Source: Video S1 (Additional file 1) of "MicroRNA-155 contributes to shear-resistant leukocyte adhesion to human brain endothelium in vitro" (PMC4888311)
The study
The authors change microRNA-155 levels in a human brain endothelial cell line (hCMEC/D3), with or without inflammatory cytokines, and test leukocyte adhesion to it under flow.

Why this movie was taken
It is the representative example of the flow assay. Jurkat cells (human T cell line), labelled with the green dye CMFDA, are passed over an hCMEC/D3 monolayer in an Ibidi µ-Slide VI channel. Left: phase-contrast (called brightfield in the caption), showing the monolayer. Right: FITC channel, showing labelled Jurkat cells; yellow arrows are the authors' marks for arrested cells and are already drawn in the first frame. The assay uses 0.5 dyn/cm² for 5 min, then 1.5 dyn/cm² for 30 s; 10x objective, field 640 × 480 µm per panel, 40 images/min in the methods. No clock is printed. Transfection or cytokine treatment of this monolayer is not stated, and whether the clip covers the whole 5.5 min recording is unsure.

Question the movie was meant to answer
Can monolayer and leukocytes be followed together live, and how do the Jurkat cells behave on the endothelium under flow?

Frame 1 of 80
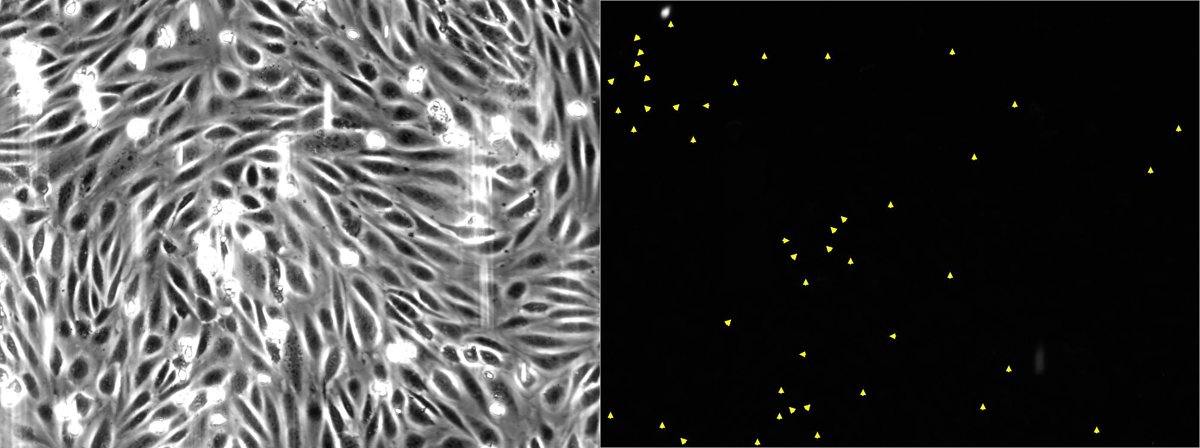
The hCMEC/D3 cells stand in for the inner wall of a brain microvessel, and the Jurkat cells stand in for circulating T lymphocytes. In other work, adhesion under flow depends on brief tethers that slow a cell, followed by firmer integrin bonds, notably VLA-4 to VCAM-1 and LFA-1 to ICAM-1; on cytokine-stimulated human brain endothelial models, blocking α4 and β2 integrins together leaves few T cells arrested (PMC10204262). Arrest therefore requires bonds to form faster than shear breaks them. The assay asks how often that happens at a weak 0.5 dyn/cm², and which cells then resist 1.5 dyn/cm².

The endothelium is an essentially confluent sheet of spindle-shaped cells. They align in swirling local domains rather than along one common axis, as expected of cells grown largely without sustained flow.

T-cell capture has barely begun in the CMFDA panel. One compact labelled Jurkat cell lies near the edge of the field, while a short faint smear is probably another travelling during the exposure. Nearly all the authors' arrows point to places without CMFDA signal, so they mark arrests still to come. The phase panel tells a different story: bright, rounded bodies already sit at essentially every arrow. Bodies found where the authors mark arrested Jurkat cells are most likely those same cells, so this phase image was probably not taken at the same moment as its CMFDA partner. It should not be read as dying or detaching endothelium.

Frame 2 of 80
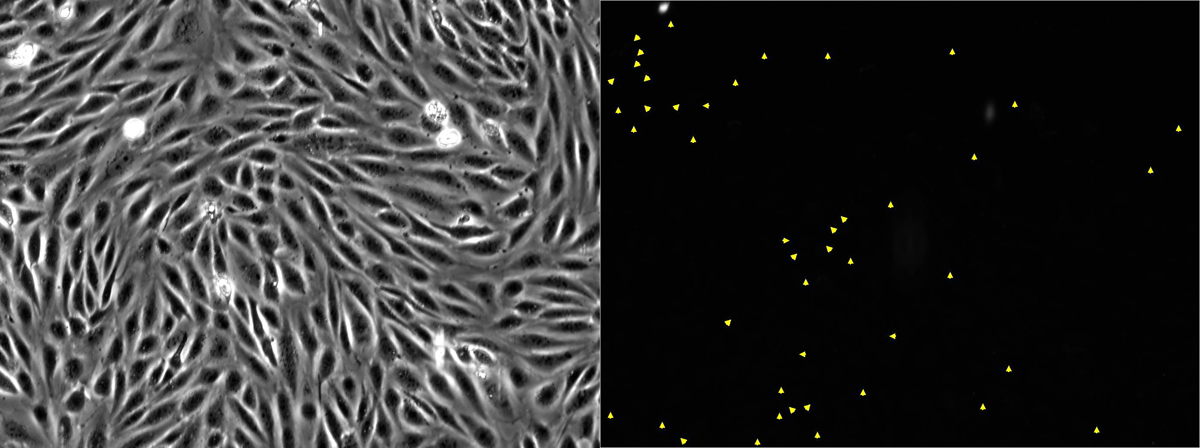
The system is really at its start now: a continuous hCMEC/D3 sheet carrying very few cells. The crowd of bright rounded bodies vanishes from the phase panel in one step, but this is not flow clearing the endothelium. The whole sheet jumps sideways by about 6 µm in the same step, while the faint background under the CMFDA cells does not move, so two phase images from different times have been placed next to each other. Nothing can be concluded here about how strongly loose cells were attached.

The sheet has no visible gaps. The few rounded or granular bodies left on it have no CMFDA signal, so most are probably rounded or damaged endothelial cells or debris rather than labelled Jurkat cells.

The CMFDA-bright Jurkat cell near the edge shifts about 6 µm toward that edge over a still background. It is therefore held only loosely, perhaps rocking on a few bonds as flow starts or fluctuates. The earlier faint smear is gone and two new faint signals appear elsewhere, probably cells in transit above the wall. No new arrest is evident.

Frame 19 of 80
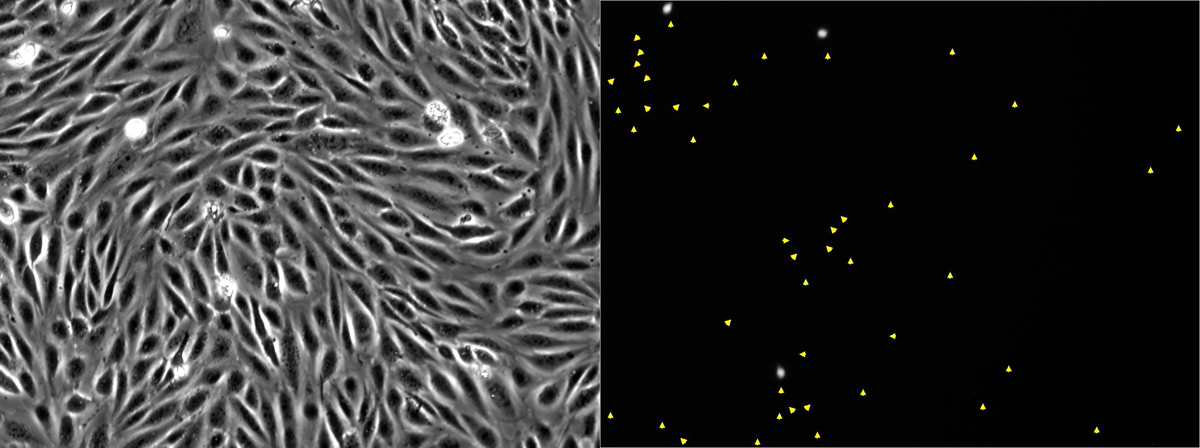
The endothelium has now captured two more Jurkat cells, and one shows how capture proceeds. Between passing cells, drawn out by motion into CMFDA streaks along the flow axis, two compact labelled cells appear, each matching a rounded body on the monolayer. The upper one is already nearly stationary when first seen and creeps only about 4 µm. The lower one slips roughly 20 µm along the streak axis, covering most of that within about four frames and then almost stopping. This deceleration fits adhesive bonds accumulating until they balance drag. VLA-4–VCAM-1 and LFA-1–ICAM-1 are plausible candidates, but neither is visible here.

Both cells come to rest beside arrows, supporting the view that the arrows anticipate arrest sites. The first Jurkat cell now stays within a micrometre or two, so it is probably held too, and the endothelial sheet remains intact.

Each new captive appears in the phase panel only after its CMFDA signal. A body in one channel without a partner in the other can therefore still be a Jurkat cell.

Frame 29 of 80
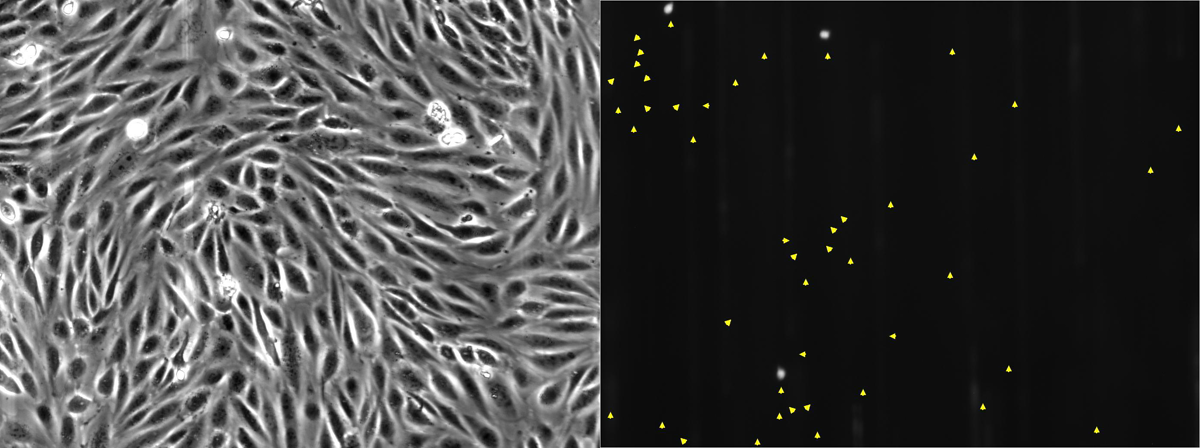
A dense stream of Jurkat cells now reaches the endothelium, but contact is not yet becoming capture. Almost no cells pass at first; then CMFDA streaks multiply along the flow axis, and by the end they are long and faint. That fits cells moving fast, many probably above the focal plane and too high to touch endothelial ligands.

At the peak of this first wave many streaks are broken into bright beads, as if the cells hesitated several times within one exposure. The flow is therefore probably jerky at this stage, although uneven illumination could give a similar pattern. Brief slow phases should favour tethering, yet no cell holds on, so too few are probably near enough to the wall.

The three captured Jurkat cells stay put as this traffic passes. Their shift of about 2 µm or less is similar to that of the endothelium, so it is mostly stage drift rather than creep, and their bonds are withstanding the drag. The endothelial sheet also stays intact.

Phase streaks multiply together with the CMFDA streaks, so they are probably the same Jurkat cells in transit. Passing bodies can look compact in phase simply because that exposure may be shorter, so compactness there does not show a slow cell.

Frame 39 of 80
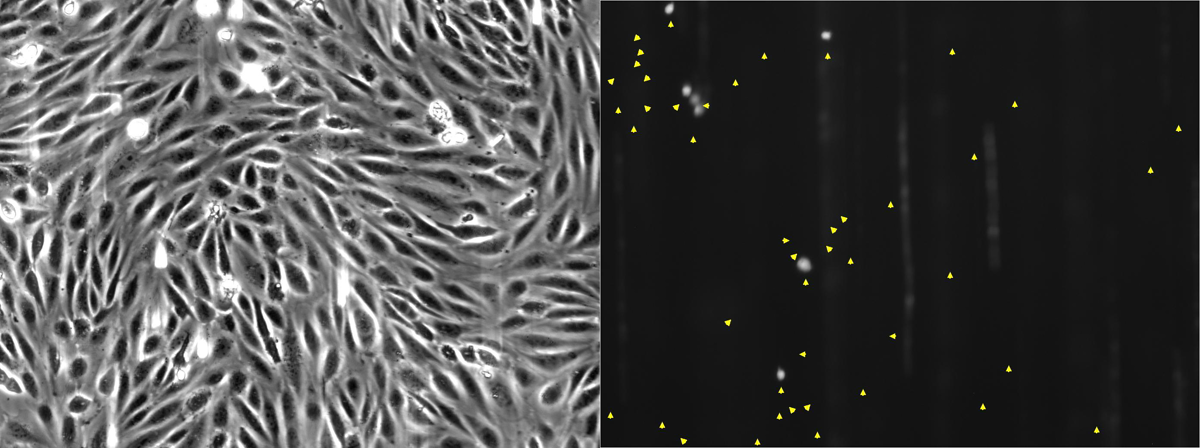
The endothelium is probably shifting from being passed over to capturing Jurkat cells again, though the new contacts are too recent to call firm. Most of the interval brings CMFDA streaks, but just before its end these become short and beaded with bright downstream tips, so cells are moving in a stop-and-go manner near the wall. One bright body comes to rest right beside the upper captive for a single frame and is gone in the next, leaving the captive in place: a contact too brief to hold.

At the end, a tight group of about three labelled cells and a larger, brighter body, perhaps a doublet, appear compact, so they moved little during that exposure. Both lie beside arrows, but neither has a clear phase counterpart yet. Only staying put will separate arrest from a brief tether.

The group appears within one frame, so the cells probably arrived as a clump. A locally ligand-rich patch, or cells catching on one another, is also possible. Because flow looks jerky just beforehand, a momentary fall in drag may have helped these cells to bind.

The three earlier captives hold as traffic passes, and the sheet stays intact.

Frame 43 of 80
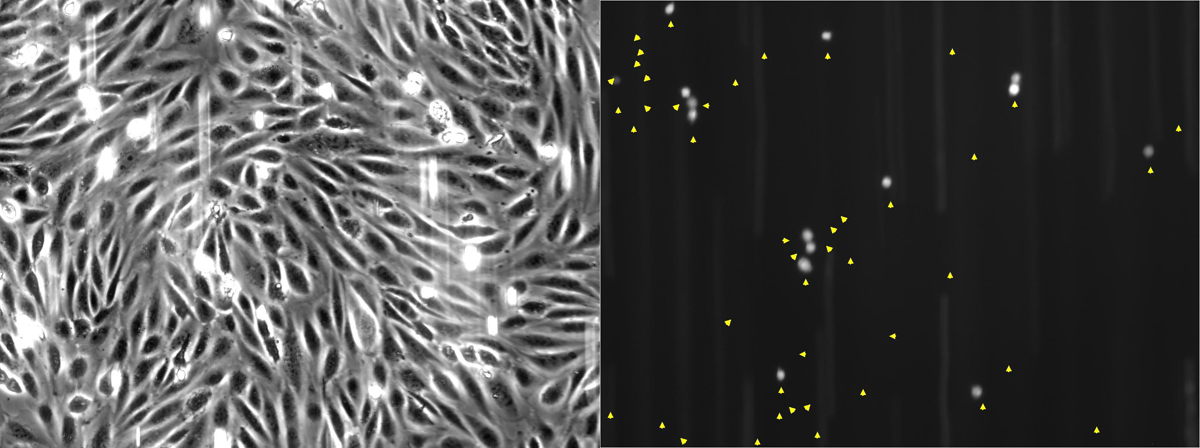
The endothelium has moved into rapid capture, and several contacts now qualify as arrests. The labelled group settles by several micrometres and then holds, as does the larger body. A single Jurkat cell near the far margin, another lower in the field, and then a bright pair each stop beside an arrow and stay put while neighbours stream past. Not every contact succeeds: an irregular clump slows at the upstream side with a long smear behind it and is gone in the next frame.

New ICAM-1 or VCAM-1 synthesis takes hours, so this burst probably reflects more T cells reaching the wall and meeting ligand already on the surface. Slower or uneven local flow could also contribute, since streaks were short and beaded just before it began.

At the end, two cells appear beside the larger captive. They may be caught by it, as adherent leukocytes capture others elsewhere through L-selectin and PSGL-1, or slowed by the disturbed flow around it. These and another new single cell still have to prove firm.

New captives show CMFDA one frame before their phase counterpart, so the phase panel runs behind; missing counterparts are not evidence of continued movement.

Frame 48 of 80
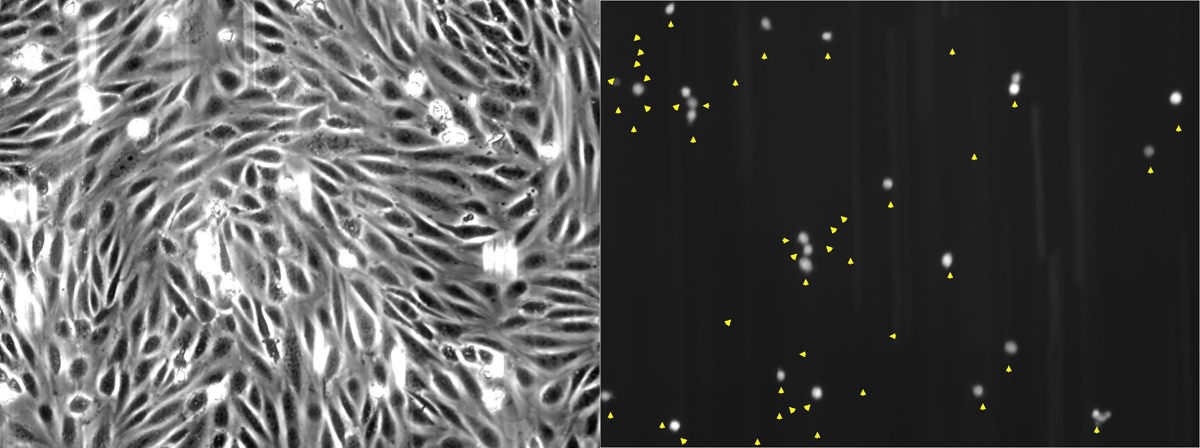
The endothelium keeps gaining Jurkat cells and visibly loses none of those already stopped. Those seen beside the larger captive now qualify as arrests, as do at least three newcomers. One of these goes from a short CMFDA smear to a fixed spot within one frame, while two others slip roughly 10 µm before holding.

An irregular clump brakes more gradually, advancing about 45-50 µm per frame twice, then only about 10 µm. Probably it slid or rolled along the wall until enough bonds formed, with several cells sharing the load, although clumping could also slow it near the surface. It is not yet proven firm. Four single cells seen at the end are too recent to call firm.

Capture across separate parts of the intact sheet argues against one sticky patch, and fits ligand being widespread.

The moving clump lies slightly farther upstream in phase than in the preceding CMFDA view, so the phase panel probably runs a little more than one frame late.

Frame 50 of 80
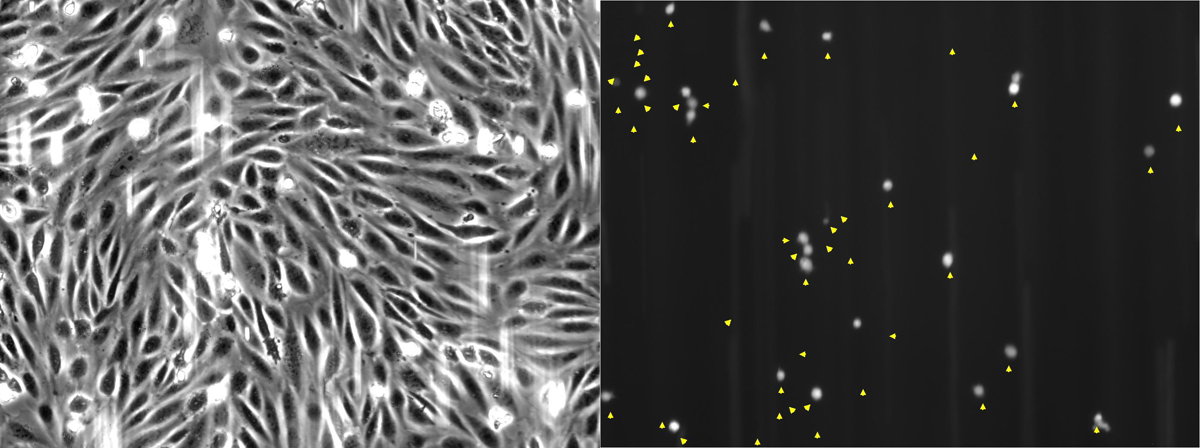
The endothelium is now holding its latest Jurkat cells, with binding firming up over the last few micrometres in most of them. All four single cells I called too recent remain attached: two barely move, while two slip about 5 µm downstream, more slowly at the end. That fits bonds still being made and broken under load before enough share the drag.

The irregular clump is the least settled. Its bright upstream cell slips about 4-5 µm, while the neighbouring lobe swings roughly 10 µm or more downstream, so the clump probably pivots on one bonded cell that carries the drag of the others through cell-cell contact.

No captive is lost, and the sheet stays intact. At the end, a compact CMFDA-bright cell appears over previously empty endothelium, and a small dim signal beside the central group could be a cell out of focus or a fragment; neither is yet an arrest. One newly held cell was still upstream in the phase view one frame after CMFDA showed it stopped, which again fits a phase lag of somewhat more than one frame.

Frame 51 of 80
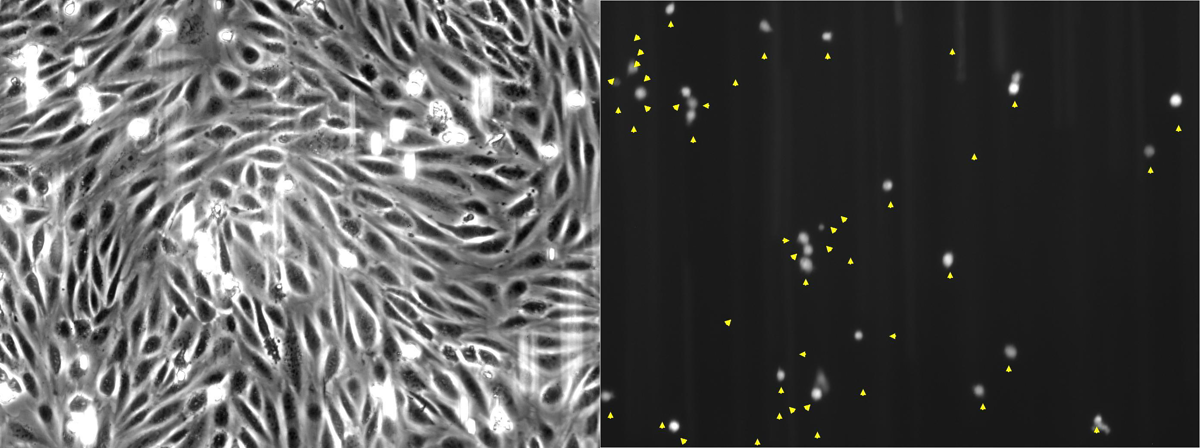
The endothelium keeps its captives while a newcomer is still braking, so arrest is again a gradual process. The compact CMFDA-bright cell that had just appeared, lower in the field, slips about 10-13 µm further downstream. It is therefore slowed, probably by bonds forming and breaking at the wall, and is not yet arrested.

Two further contacts begin. A labelled cell appears among the arrows beside the upstream group, and a dim, elongated signal lies just upstream of a captive in the lower field. The second may be a T cell colliding with the captive, or only one passing; the captive does not give way. The small dim signal near the central group persists but shifts a few micrometres, so it is at most loosely held.

All the previously arrested cells hold, and the sheet stays intact. Several phase bodies lack CMFDA counterparts; one lies directly upstream of the braking cell and may be its earlier position, consistent with the phase lag.

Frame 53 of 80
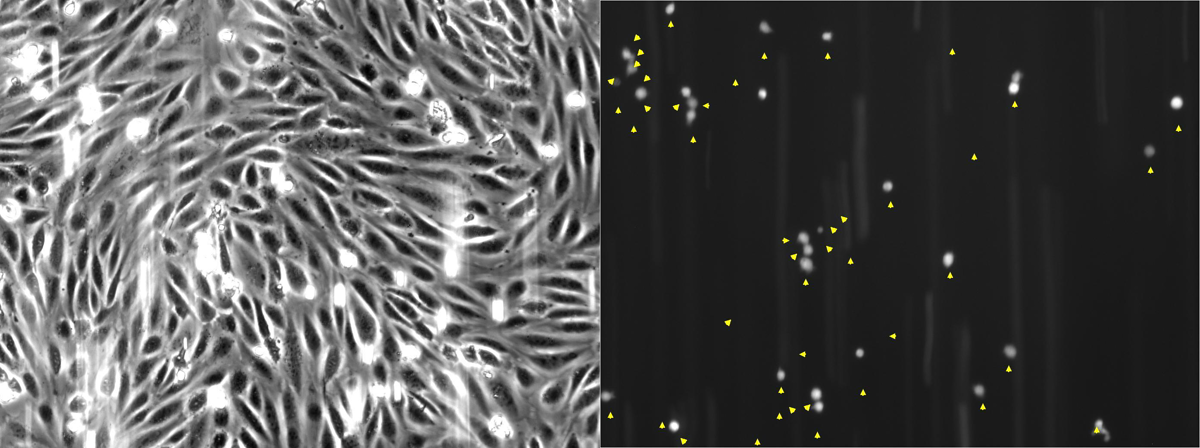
The endothelium converts at least two of the recent contacts into arrest. The braking CMFDA-labelled Jurkat cell in the lower field slips another 18 µm or so, then barely moves, so its bonds probably built up to balance drag abruptly rather than by steady slowing. The labelled cell in the upstream group also holds, and a new cell appears against its upstream side.

The dim signal I could not interpret now looks like a collision: a second compact cell sits just downstream of that captive and stays there. It probably rolled around the captive and bound in its sheltered wake, either to endothelial ligand or to the captive itself. The two cells could instead have swapped places, since their identities are not tracked.

Another bright cell appears near the upper field with no arrow immediately beside it, so it may still slip or leave. The irregular clump at the far lower margin is also insecure: it creeps about 5 µm further, and its lobe now trails almost directly downstream of the bright cell, so one cell probably bears most of the drag. Traffic becomes denser at the end, yet no captive is lost and the sheet remains intact.

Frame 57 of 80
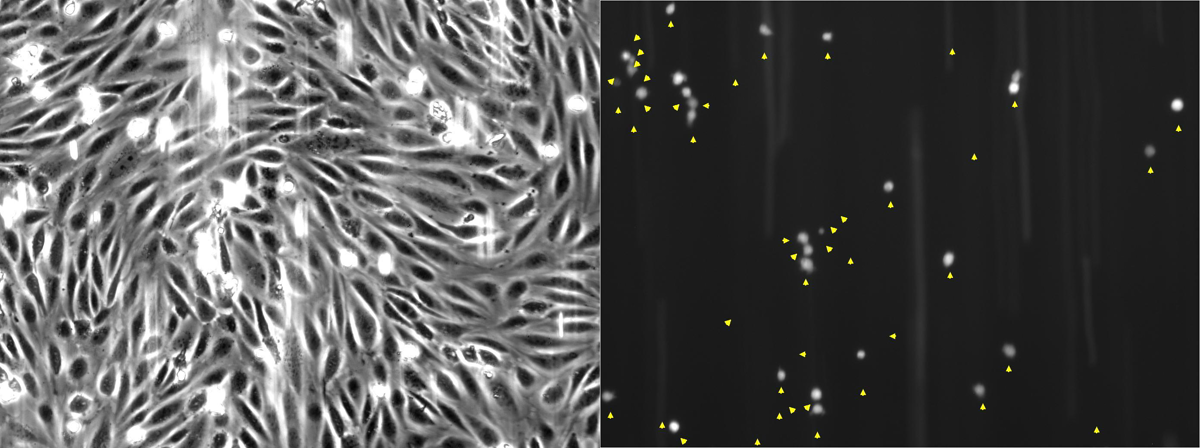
The endothelium is now showing failed capture alongside firm arrest, and it loses a contact that had seemed settled. The irregular clump at the far lower margin, nearly stopped beside its arrow for about seven frames while creeping some 15 µm, breaks away within one frame and leaves the field over the next two or three. It had been pivoting with its other cells hanging downstream, so probably the few bonds of one anchoring cell had to carry the drag of the whole clump until they gave way. An arrow nearby therefore does not guarantee that a given contact holds; that arrow may mark a later cell.

The bright cell in the upper field, which I doubted for want of an arrow, slips about 20 µm downstream and is then gone. Its delayed phase image shows a similar slide, then loss, so it was probably tethered by too few bonds.

Single cells already arrested nearby stay put under the same flow, which fits differences in bond number, clump drag or local ligand rather than a general rise in shear. The previously braking lower cell and the newcomer in the upstream group both hold. One of the colliding pair settles only about 4 µm further downstream. At the end, another bright compact cell appears just upstream of the first labelled group, still unproven. The sheet stays intact.

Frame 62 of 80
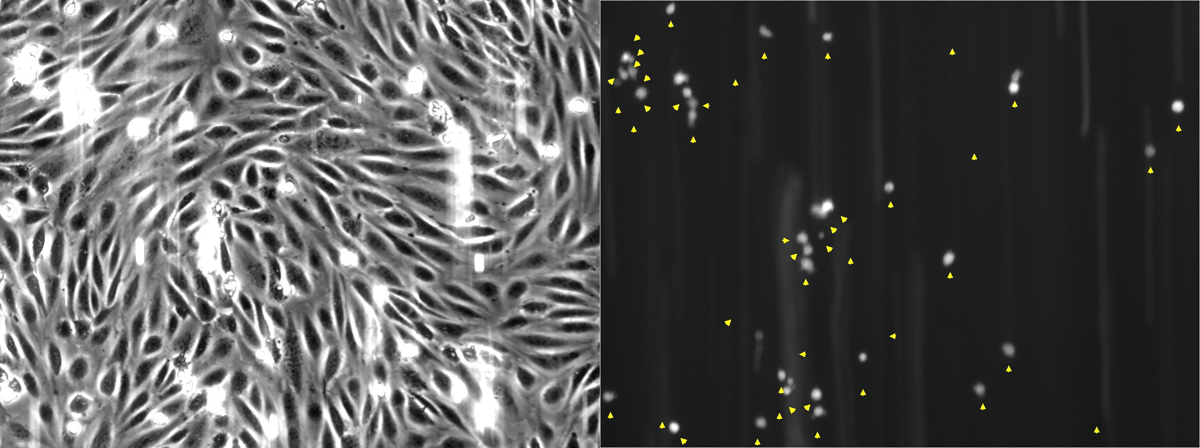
The endothelium is still recruiting, with new Jurkat cells often stopping beside ones already held. In the lower field, a CMFDA-labelled cell or small group meets a captive and remains just downstream of it for about four frames, slipping about 10 µm in ever smaller steps. Another stops nearby, beside a previously unoccupied arrow, and creeps about 5-6 µm over two frames; both now look arrested. Capture by bound neighbours, shelter in their wake or locally richer ligand could each favour such clustering, and the frames cannot separate them.

The bright cell upstream of the first labelled group also holds, so it now counts as an arrest. At the end, a bright multicellular clump appears just upstream of the central captives, and a dim, short streak suggests a slower cell above the lower group; neither is proven.

No captive is lost in this interval, and the sheet stays intact. After the clump that tore free, this suggests that most bonds still withstand this flow, with no sign of wholesale detachment from a shear step.

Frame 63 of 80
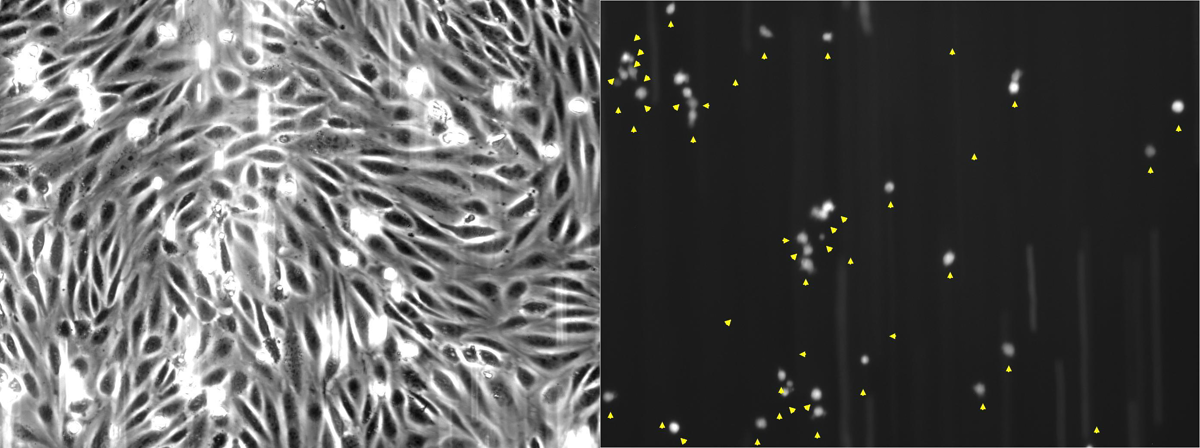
The endothelium holds its new Jurkat clump for one more frame. The CMFDA-labelled cells just upstream of the central captives shift by no more than a micrometre or two while neighbours stream past, so they are probably held, though still too recent to call firm. The clump lies over a textured, refractile patch that has been on the monolayer since the start, before any Jurkat cell was there. That patch is probably a damaged endothelial cell or debris on which the clump could have snagged, so integrin binding need not be the only cause.

The dim, slow cell above the lower group has gone without leaving a new captive there, which fits transit or a tether too brief to hold. The formerly braking single cell of the lower field creeps about 2-3 µm downstream, while the other established captives stay put on an intact sheet. Another compact signal reaches the far downstream margin, where arrest cannot be distinguished from departure.

